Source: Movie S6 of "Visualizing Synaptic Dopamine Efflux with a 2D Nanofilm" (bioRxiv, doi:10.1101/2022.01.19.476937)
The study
The authors grow rat primary midbrain dopamine neurons, together with cortical neurons, on a glass surface coated with DopaFilm, a layer of carbon-nanotube sensors whose near-infrared fluorescence rises when dopamine reaches it. They use it to film dopamine release from different parts of the neuron.

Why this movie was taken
Older methods lack the spatial resolution to separate the cell body from nearby dendrites, so the authors filmed the region around the soma of a dopamine neuron. Green is TH-GFP (GFP under the tyrosine hydroxylase promoter), marking the putative dopamine neuron; per the methods it is recorded before activity imaging, so it is probably a still background. The other colours overlaid on it are presumably the DopaFilm signal (ΔF/F, brighter with more dopamine); no colour key is given. Single panel, widefield, 40x objective, room temperature. The caption does not say whether a light stimulus was used; no drug is mentioned. The printed clock runs from 0.00 to 109.78 s over 1000 frames, about 0.11 s apart. Scale bar 20 µm.

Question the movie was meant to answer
Where, relative to the soma and its processes, does DopaFilm signal change, if at all, and when?

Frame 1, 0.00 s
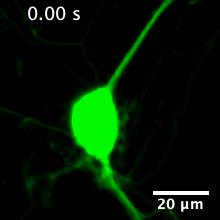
A putative midbrain dopamine neuron sits on DopaFilm, its soma filled with TH-promoter-driven GFP. The soma, about 16 by 25 µm, sends thick tapering processes from opposite poles, most likely primary dendrites. Thinner TH-GFP-positive neurites run nearby, and some may be axons, of this cell or of others. Cortical neurons are unlabelled, so apparently empty areas may hold cells.

Dopamine neurons make dopamine through tyrosine hydroxylase and load it into vesicles with VMAT2. Work in midbrain slices shows that they release it from soma and dendrites as well as axons, by calcium-dependent exocytosis; there it acts on D2 autoreceptors that restrain firing. Many also fire spontaneously as pacemakers, so release might not need a stimulus. Because the film lies beneath the cells, it should mainly report dopamine escaping from their undersides, before diffusion and reuptake dilute it. The test is whether dopamine appears under the soma, under the proximal processes, or from neurites crossing nearby.

At time zero, no DopaFilm signal is distinguishable around the soma or along any process, so the film is at baseline with no release detectable above the display threshold. This does not exclude tonic dopamine, which ΔF/F would absorb into its baseline, and the saturated GFP could mask weak signal under the soma. The GFP shows cell identity and shape, not activity.

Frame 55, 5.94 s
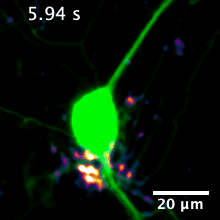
Dopamine efflux begins as brief bursts that alternate between sites around the lower dendrite, where it leaves the soma and fine TH-GFP neurites converge. After a faint patch beneath the upper soma at 2.86 s, DopaFilm saturates at 4.18 s at the soma's lower edge and at a spot about 10 µm outside it beside the dendrite, and both fade by 5.06 s. At 5.28 s a separate patch about 6 µm across saturates on the dendrite's other side, while the first sites stay almost dark. By 5.94 s that patch has waned and the first side surges again, as a cluster roughly 10 µm across with signal along the dendrite base. A spot about 5 µm outside the soma's upper flank has been lit since about 4.6 s.

This alternation suggests separate sources, each releasing by calcium-driven exocytosis, rather than one pulse spreading outward. Dopamine diffuses tens of micrometres in a second, so the discrete hotspots probably mark local sources, although uneven sensor response could contribute. The sources could be somatodendritic membrane or the neurites, possibly another cell's axons. So far the strong release is confined to the lower pole; most of the soma and the upper dendrite show little signal, although strong signal under the GFP should show through. Whether the cell fires spontaneously or is stimulated, the movie cannot show.

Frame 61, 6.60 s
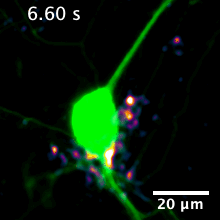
Dopamine release keeps shifting between sites around the soma instead of rising and falling as one pulse. Beside the lower dendrite, the cluster that dominated at 5.94 s fades over about 0.6 s, probably as release there slackens and diffusion, perhaps with DAT reuptake, clears dopamine from the film. Meanwhile DopaFilm signal intensifies on the opposite side of the dendrite base, only a few micrometres away. A new group of hotspots about 8 µm across then appears beside the soma's flank between 6.38 and 6.60 s, next to a spot that had been brightening since about 4.6 s.

Spread from the dendrite base is unlikely to explain this group: it lies about 15 µm away, with only weak signal between. Separate sites, each with its own timing, fit better. Release is also less confined to the lower pole than it first appeared, although the upper dendrite stays nearly silent. The new group overlaps faint TH-GFP, so neurites touching the soma remain as plausible a source as somatic membrane.

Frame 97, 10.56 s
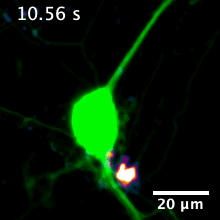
Dopamine release dies down and then restarts at a site used a few seconds before. At 7.04 s DopaFilm saturates in a focus about 2 µm across, roughly 4 µm inside the outline of the upper soma, and by 7.26 s weaker signal lies there and along the base of the upper dendrite. It is nearly gone by 7.48 s. This is the best evidence so far for efflux beneath the cell body itself, although the GFP would hide a neurite there and a local sensor disturbance is possible. Release is therefore not restricted to the lower pole, where most signal has meanwhile faded.

Some sites are reused: the flank spot dims by 8.58 s, brightens again at 9.24 s, then fades, and a spot at the lower dendrite base also recurs. After near-quiet from 9.90 s, a patch about 6 to 7 µm across saturates by 10.56 s beside the lower dendrite, centred within 1 µm of the patch that fired at 5.28 s.

Fixed differences in sensor sensitivity cannot explain this changing pattern. Probably each site releases with low probability or its own local calcium signal, although several cells' neurites could contribute.

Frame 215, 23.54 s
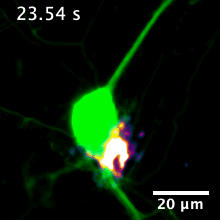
Dopamine release peaks, falls silent, and then returns at the junction of the soma and lower dendrite as an efflux of similar size. By 10.78 s the junction has joined the burst beside the dendrite, and together they saturate about 64 µm² of film before fading by 11.7 s. From 12.5 to 14.3 s the film is at baseline. Small, brief events follow: the junction alone at 14.52 s, the upper soma edge and flank at 18.92 s, a spot about 25 µm away near a dendritic branch at 19.14 s, two short arcs flanking the lower dendrite base at 19.36 s, and weaker junction signals until 22.66 s.

By 23.54 s, DopaFilm saturates over roughly 9 by 11 µm (56 µm²), reaching about 2 µm under the soma, with weaker spots along its flank. This fits efflux from the cell body's edge, although touching neurites or diffusion from outside could contribute. The 10.56 s burst site stays mostly dark, so the junction can release without it.

Recurrence at this junction suggests a preferred release zone, probably recruited by intermittent calcium entry, perhaps burst firing. Stimulation remains possible, but such irregular timing fits spontaneous activity better. A dim notch inside the signal probably reflects a local gap in sources or sensor response.

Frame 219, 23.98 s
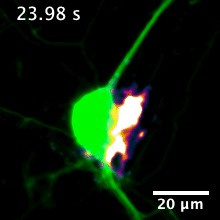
A second, larger dopamine efflux begins along the soma's flank while the one at the lower dendrite junction is already waning. At 23.76 s the flank spots have dimmed and the junction signal has slightly contracted; within the next 0.22 s DopaFilm saturates over roughly 8 by 15 µm beside the flank. Dopamine could diffuse that far in this time, but dilution would not build a separate, saturated peak after the intervening spots had dimmed, so new release is much more likely. It probably reflects many vesicles fusing almost together, and perhaps a calcium signal reaching the two zones at different times.

This zone overlaps the faint TH-GFP neurites that lit near 6.60 s. Its core lies outside the soma, with a weaker margin beneath the edge, so contacting neurites are at least as plausible a source as somatic membrane. Faint spots along the first 10 µm or so of the upper dendrite hint at weaker release there, or spread. The dark notch has deepened as the junction signal declines, consistent with a local gap in sources or sensor response.

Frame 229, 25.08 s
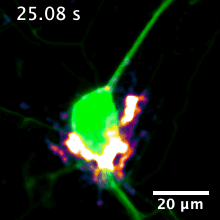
Dopamine release restarts at the lower dendrite junction and then recruits the soma's opposite flank, so efflux now wraps around the lower pole. Both earlier zones shrink by 24.20 s, but the junction rebounds by 24.64 s, contracts slightly, and expands again by 25.08 s. Clearance alone cannot produce rebounds, so vesicles probably fuse in repeated volleys, perhaps driven by calcium entry during successive spikes.

On the opposite flank, DopaFilm goes from a small spot to saturation between 24.64 and 24.86 s, with its outer end among the strongest parts, which favours local release over spread from the junction. By 25.08 s the two zones join in a band following the soma's contour and reaching beneath its edge. This strengthens the case for somatic membrane, though a thin TH-GFP neurite meets the soma nearby. The first flank's core meanwhile narrows and separates from the soma, so neurites remain plausible there. The upper dendrite's base brightens only briefly, around 24.64 s, leaving one spot.

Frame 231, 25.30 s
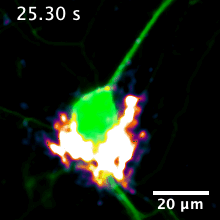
Dopamine efflux at the three zones now strengthens together and merges, making this the largest release so far. Within 0.22 s, saturated DopaFilm signal forms a crescent about 30 µm across around the soma's lower half. The first flank's core, which had pulled away from the soma, rejoins the junction, while the opposite flank thickens outward and takes in a once-separate spot. Such joint growth needs more dopamine, not just spread, so many sites probably fuse vesicles in one volley, perhaps driven by a shared calcium rise.

Diffusion could still supply much of the outer margin, since dopamine crosses several micrometres in this time. Small outlying spots brighten in place, which fits minor release sites or sensor-rich patches. The notch partly fills, so its sensors do respond; it is probably a source-poor or less sensitive patch.

Most of the soma's centre and the upper dendrite show only weak signal, despite a few spots up to about 20 µm along the dendrite. Release therefore remains strongly biased to the lower pole.

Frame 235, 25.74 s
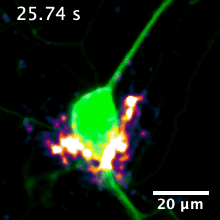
Clearance now outpaces release, so the merged dopamine efflux breaks back into the zones that formed it. The saturated crescent thins along its outer margin and beside the dendrite base by 25.52 s, then splits by 25.74 s into a row of patches on the opposite flank, a core about 4 µm wide at the junction, and two small foci at the far end of the first flank. Diffusion into the medium probably does most of this, perhaps helped by DAT, which works slowly at room temperature.

The margins fading first supports my suggestion that diffusion supplied much of them. The surviving cores probably mark the strongest or still active sources, although sensor-rich patches would also stay above saturation longest. The junction core still reaches beneath the soma's lower edge, consistent with somatodendritic release, whereas the first flank's foci lie several micrometres outside it, favouring neurites there. The upper dendrite shows only flickering spots.

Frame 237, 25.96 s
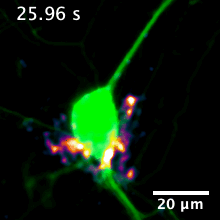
Dopamine efflux keeps collapsing across the soma's lower half, but one small site beside the lower dendrite releases against the trend. On the opposite flank, DopaFilm drops out of saturation except for a small spot. The junction core shrinks to about 4 by 6 µm, still partly beneath the soma's edge, while the first flank's two foci dim and lose their bright link to it. The upper dendrite's spots nearly vanish.

Free dopamine should leave patches this small within tens of milliseconds. Cores that last 0.2 s or more therefore suggest continuing release, dopamine held in the narrow cleft under the cell, or slow unbinding from the sensors. The last option means persistence alone is weaker evidence of active sources than I implied.

The new spot, about 3 to 4 µm across, rises several micrometres from the dendrite as its neighbours fade. Spread cannot easily explain this, so a separately timed release is likely, from a dendritic branch or an unresolved neurite.

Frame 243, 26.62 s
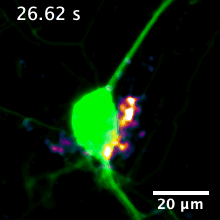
Dopamine release nearly dies out and then restarts, mostly along the first flank, while the opposite flank stays almost quiet. By 26.40 s DopaFilm retains strong signal only in a junction core about 3 to 4 µm wide and at the first flank's far focus, and the lone site beside the lower dendrite has faded. Within the next 0.22 s the first flank lights up over roughly 8 by 11 µm. Its new saturated core sits where there had been only a weak focus, about 4 µm outside the soma, so neurites remain a likely source.

The junction core strengthens and regains its link to a spot beside it, so these two zones may share a calcium rise that the opposite flank missed or failed to convert into release.

Nearby sensors lost most of their signal between 26.18 and 26.40 s, so slow unbinding alone poorly explains the persistent junction core; continuing release or trapped dopamine is likelier. Small spots persist along the upper dendrite.

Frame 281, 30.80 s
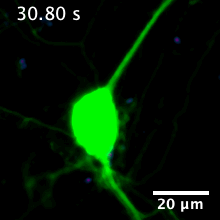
The bout of dopamine release peaks once more along the first flank and junction, then winds down to small sites that fire alone. At 26.84 s DopaFilm saturates over about 6 by 9 µm at the flank and 3 by 6 µm at the junction, joined by a strip along the soma's edge. By 27.28 s the opposite flank is dark and the junction weak, and by 28.16 s only a far focus about 3 µm wide, roughly 5 µm outside the soma, remains strong.

The junction then releases twice on its own, at 28.60 s over about 3 by 4 µm and again at 30.36 s over a similar patch, with dark film around it each time, so spread cannot explain it. By 30.80 s the film is again nearly at baseline. This independence qualifies my shared-calcium suggestion: perhaps few sites succeed in each volley, or calcium entry is local.

The far focus stays lit between these two events, strong until 29.48 s and gone by 30.14 s. Repeated small releases, probably from a contacting neurite, would fit, although locally trapped dopamine or unusually slow sensors could contribute.

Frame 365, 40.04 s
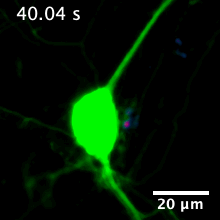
Dopamine release continues as brief, local events separated by near-silence, and the active site moves around the soma. At 32.34 s DopaFilm saturates over roughly 5 by 6 µm beside the lower dendrite, on the side of the 5.94 s cluster and across the dendrite from the 10.56 s burst, with weaker signal along the soma's lower edge and both flanks. The same spot fires again at 36.08 s, almost alone. Such reuse, 6 to 7 µm outside the soma, favours a fine neurite or dendritic branch. In between, the junction gives modest signals at 34.10 to 34.76 s.

Release then moves to the upper dendrite. At 36.96 s modest signal appears at its base, which had also responded in earlier bouts, and by 37.40 s a patch at least 4 µm across saturates about 35 µm along it, at the edge of the view. It fades by 38.28 s. This may be dendritic release, though part of it lies out of view.

At 39.60 s the first flank saturates over about 2 by 5 µm, roughly 4 µm outside the soma among TH-GFP neurites, again a plausible source. By 40.04 s this has decayed to a faint spot.

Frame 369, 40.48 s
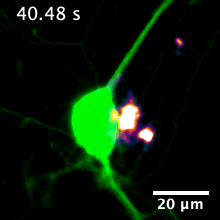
A strong new dopamine efflux begins at the first flank, and a second site fires just after it while the lower dendrite junction stays dark. By 40.26 s DopaFilm saturates over roughly 7 by 9 µm, enclosing the spot that had fired at 39.60 s and nearly faded, so many more vesicles probably fused in this second volley. This flank can therefore release strongly without the junction, which argues further for local control.

By 40.48 s a separate saturated focus, about 5 µm across, appears some 10 µm from the soma's edge. Dopamine could diffuse there, but a detached peak beyond dimmer film favours local release. Somatic membrane cannot lie directly above it; a faint or unresolved neurite, perhaps an axon of this or another cell, is likelier.

Weaker signal spreads beneath the soma's flank and appears along the upper dendrite base, from spread or minor somatodendritic release. A small spot far out beside the upper dendrite, flickering since 39.38 s, stays lit and is probably another site.

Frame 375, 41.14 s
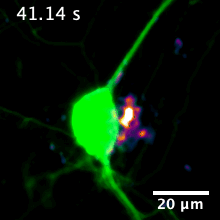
Dopamine efflux at the first flank peaks and then collapses, and this time it also hugs the cell body. By 40.70 s DopaFilm saturates over roughly 10 by 15 µm and links to the outer focus. A narrow strip follows the soma's contour toward the lower dendrite, with dimmer film just outside its lower end. Diffusion from the core would not readily produce such a strip, so somatic membrane, or a neurite lying against it, probably released too. The junction itself shows only weak signal.

Clearance then wins. By 41.14 s the core has shrunk to about 3 by 7 µm, only a few micrometres outside the soma, while the strip and outer focus have faded to weak remnants. The core may be the strongest source or more sensitive film.

A small spot on the upper dendrite base brightens at 40.92 s as the flank wanes, hinting at minor, separately timed dendritic release. The distant spot beside that dendrite holds until then, before dimming.

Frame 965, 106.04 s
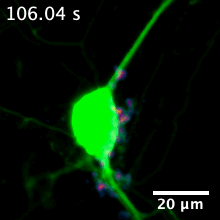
Over the next minute dopamine release recurs as brief local bursts at mostly the same sites, and at 106.04 s the latest one is fading. The first flank saturates repeatedly, for example at 48.84, 57.42, 67.32, 71.50 and 99.22 s, the junction at 59.84, 73.04 and 89.76 s, and sites beside the lower dendrite at 59.84 and 97.24 s. The upper pole, only modest before, now saturates along about 10 µm of soma edge and dendrite base at 76.34 and 90.42 s, each time with the first flank. The opposite flank fires almost alone at 88.44 s. At 95.70 s a 2 by 4 µm focus lights on the upper dendrite about 12 µm from the soma, with dark film around it, which favours dendritic release, though a crossing neurite could do the same.

The longest pause lasts about 5 s, and mean signal between 37 and 74 s is only about a tenth lower than before, so vesicle supply and sensors hold up. Such irregular recurrence fits spontaneous activity.

The latest burst starts at the flank by 105.38 s and by 105.82 s follows the soma's edge in a strip about 25 µm long. By 106.04 s only a patchy, weaker strip remains, reaching beneath the edge. Somatic membrane, or a neurite lying against it, would fit.

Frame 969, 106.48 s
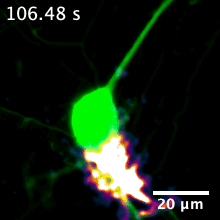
Dopamine release surges beside the lower dendrite and then recruits the junction with the soma, in the second-largest efflux so far after that of 25.30 s. By 106.26 s DopaFilm saturates over roughly 12 µm, centred about 5 µm to the dendrite's side, where only weak spots had been. This zone encloses the site of the 5.28 and 10.56 s bursts, so a reused neurite or dendritic branch site is plausible. A separate small bright spot already marks the soma's lower edge.

By 106.48 s the saturated zone is about 30 µm long, covers about 180 µm², roughly two-thirds of the 25.30 s zone, and reaches about 3 µm beneath the soma. It grew mainly toward the soma while its outer margin barely moved. Diffusion alone should spread more evenly, so the junction probably released too, supporting a somatodendritic contribution. Small foci across the dendrite and a strip near its distal branch also brighten.

Meanwhile the flank and upper dendrite dim, again favouring local control.

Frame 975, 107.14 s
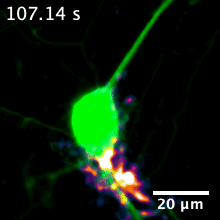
Dopamine efflux holds briefly and then breaks up into two main cores, which supports my reading that the lateral site and the soma-dendrite junction released separately. Until 106.70 s the zone keeps nearly its full extent: DopaFilm brightens to saturation along the lower dendrite, 15 to 20 µm from the soma, while gaps open near the flank. Some release therefore probably continued along the dendrite as it slackened elsewhere, though spread could contribute.

Clearance then dominates. By 107.14 s a junction core about 5 by 8 µm still reaches beneath the soma's edge, consistent with somatodendritic release, and a second, about 7 by 5 µm, lies beside the dendrite, favouring a neurite or branch. The dendrite just beyond the junction darkens between them, so this stretch is probably source-poor or over less sensitive film.

Faint signal returns at the upper soma edge and a small spot brightens about 5 µm outside the flank, suggesting minor, separately timed release.

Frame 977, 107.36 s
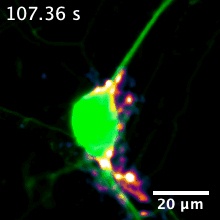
Dopamine release now breaks out at the upper pole of the soma while the lower efflux continues to wane. Within 0.22 s, DopaFilm goes from faint signal to a strong band hugging about 10 µm of the upper soma edge, a similar length of the adjoining flank and the first 5 to 7 µm of the upper dendrite, with saturated foci at the dendrite's base. Spread from the lower pole cannot explain this, because the flank between them holds only small spots. The band's fit to the cell's outline, across soma and dendrite, favours somatodendritic exocytosis, though a neurite lying against the membrane or slight cell movement could contribute. The upper pole lit in nearly the same shape at 76.34 and 90.42 s, so it is a reusable release zone that responds less often than the junction.

The spot about 5 µm outside the flank also brightens, probably a neurite site. Below, the junction core narrows and the lateral core shrinks, so the poles are out of phase, perhaps through local calcium signals or chance release.

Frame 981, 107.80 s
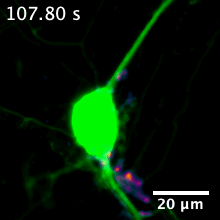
Dopamine release largely stops at both poles, and clearance removes most of what had escaped. The upper-pole efflux proves very brief. After rising within 0.22 s, its DopaFilm band loses saturation and nearly all its flank portion by 107.58 s, leaving only traces and a modest spot beside the upper dendrite base by 107.80 s. One volley of exocytosis followed by diffusion would fit. Slight movement could also give a short signal along one side of the cell's outline, but the bands at 76.34 and 90.42 s were stronger and faded over several frames, so repeated local release remains likelier.

The junction core shrinks to two small spots at the soma-dendrite edge. The lateral zone also dims, yet keeps the most signal, in patches strung out alongside the lower dendrite. Strong sources, trapped dopamine or sensitive film could each explain that. Since both poles now decline together, my "out of phase" description applied only to the upper pole's onset.

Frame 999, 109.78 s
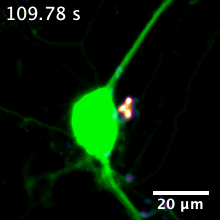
Dopamine efflux ends the movie by switching back to the first flank, after the lower pole goes almost quiet. By 108.24 s DopaFilm is near baseline. A small spot about 5 µm outside the flank, at the same place as the one seen from 107.14 s, then brightens and extends toward the soma by 109.12 s, while the lateral site beside the lower dendrite recovers only weakly. By 109.34 s the flank shows three lobes; by 109.56 s these merge and saturate over roughly 5 by 9 µm, with weaker signal beneath the soma's edge, and by 109.78 s the signal contracts to the three lobes again.

A smaller flank release also preceded the 40.26 s burst, at 39.60 s, and most flank bursts follow weaker activity within about 1.3 s, though a few rise from near-silence. Weak release may thus lead into larger volleys, perhaps as calcium builds up, or both may simply belong to the same active spell. The core lies outside the soma and the signal beneath it fades first, so a contacting neurite is the likelier main source, with spread under the cell body. A faint junction spot brightens alongside, hinting at a partly shared trigger.

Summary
Dopamine neurons can release dopamine from soma and dendrites as well as axons. In midbrain slices somatodendritic release is calcium-dependent and vesicle-like (PMC8889187), and occurs spontaneously as well as on stimulation (PMC6754207). Here the signal presumed to be DopaFilm begins at baseline and shows repeated local efflux around one putative dopamine neuron throughout the 110 s. It starts at 4.18 s beside the lower dendrite, alternates between that dendrite's two sides, and peaks again at 10.78 s before near-silence. The largest bout of the movie runs from about 23.5 to 27.3 s: the soma-dendrite junction, first flank and opposite flank activate in sequence, merge at 25.30 s over about 275 µm² and separate again. Brief bursts at the junction, the flanks, beside the lower dendrite and at the upper pole then recur, with no pause longer than about 7 s in the whole movie. The second-largest efflux comes beside the lower dendrite (106.26–106.70 s), followed by the upper pole (107.36 s) and the first flank (109.34–109.78 s). Mean signal does not run down over the movie. Reuse of a few sites with changing participation suggests local control of release, but neither calcium nor firing was measured.

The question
Largely answered for place and time. Signal changes in repeated transients, most lasting from a fraction of a second to about one second. It is strongest in the ring within 3 µm outside the soma's edge, above all at the lower dendrite junction and the first flank, and roughly thirty times weaker on average beneath the soma's interior, where saturation is reached only at 7.04 and around 25.30 s. The upper pole responds less often, but strongly at 76.34, 90.42 and 107.36 s. The movie separates these locations but cannot assign them to somatic membrane, dendrite or overlying neurites; widefield blur, diffusion, slight movement and neurites hidden by the GFP limit that. Whether release was spontaneous is not stated. Its irregular recurrence resembles the study's movie of spontaneous dendritic activity more than its evoked one, where a single broad rise decays over about 10 s.

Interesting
1. The first flank's strongest peaks lie about 4 to 5 µm outside the soma, over faint TH-GFP neurites (26.62, 40.26, 109.56 s). These could be dopaminergic contacts from this or another cell. Location: fairly sure; source: unsure. Sparse labelling, single-cell stimulation and post-hoc VMAT2, Bassoon and MAP2 staining would test this.

2. Sites recur in place but in different combinations. The patch beside the lower dendrite at 5.28 s returned at 10.56 s within 1 µm, and the one across the dendrite at 32.34 s returned at 36.08 s. The junction tends to be active together with sites beside the lower dendrite, and the upper pole with the first flank; spread between neighbours may add to this. Low release probability or local calcium entry could explain the rest. Recurrence: sure; mechanism: a guess. Simultaneous calcium imaging, varied external calcium, tetrodotoxin and a uniform dopamine application to map sensor sensitivity would help.

3. Ten of 13 first-flank bursts followed weaker flank signal within 1.3 s, more often than at other times, but three rose from near-silence. Calcium build-up, burst firing or simple clustering into active spells could cause this. Confidence is low. Patch recording during imaging would test it.

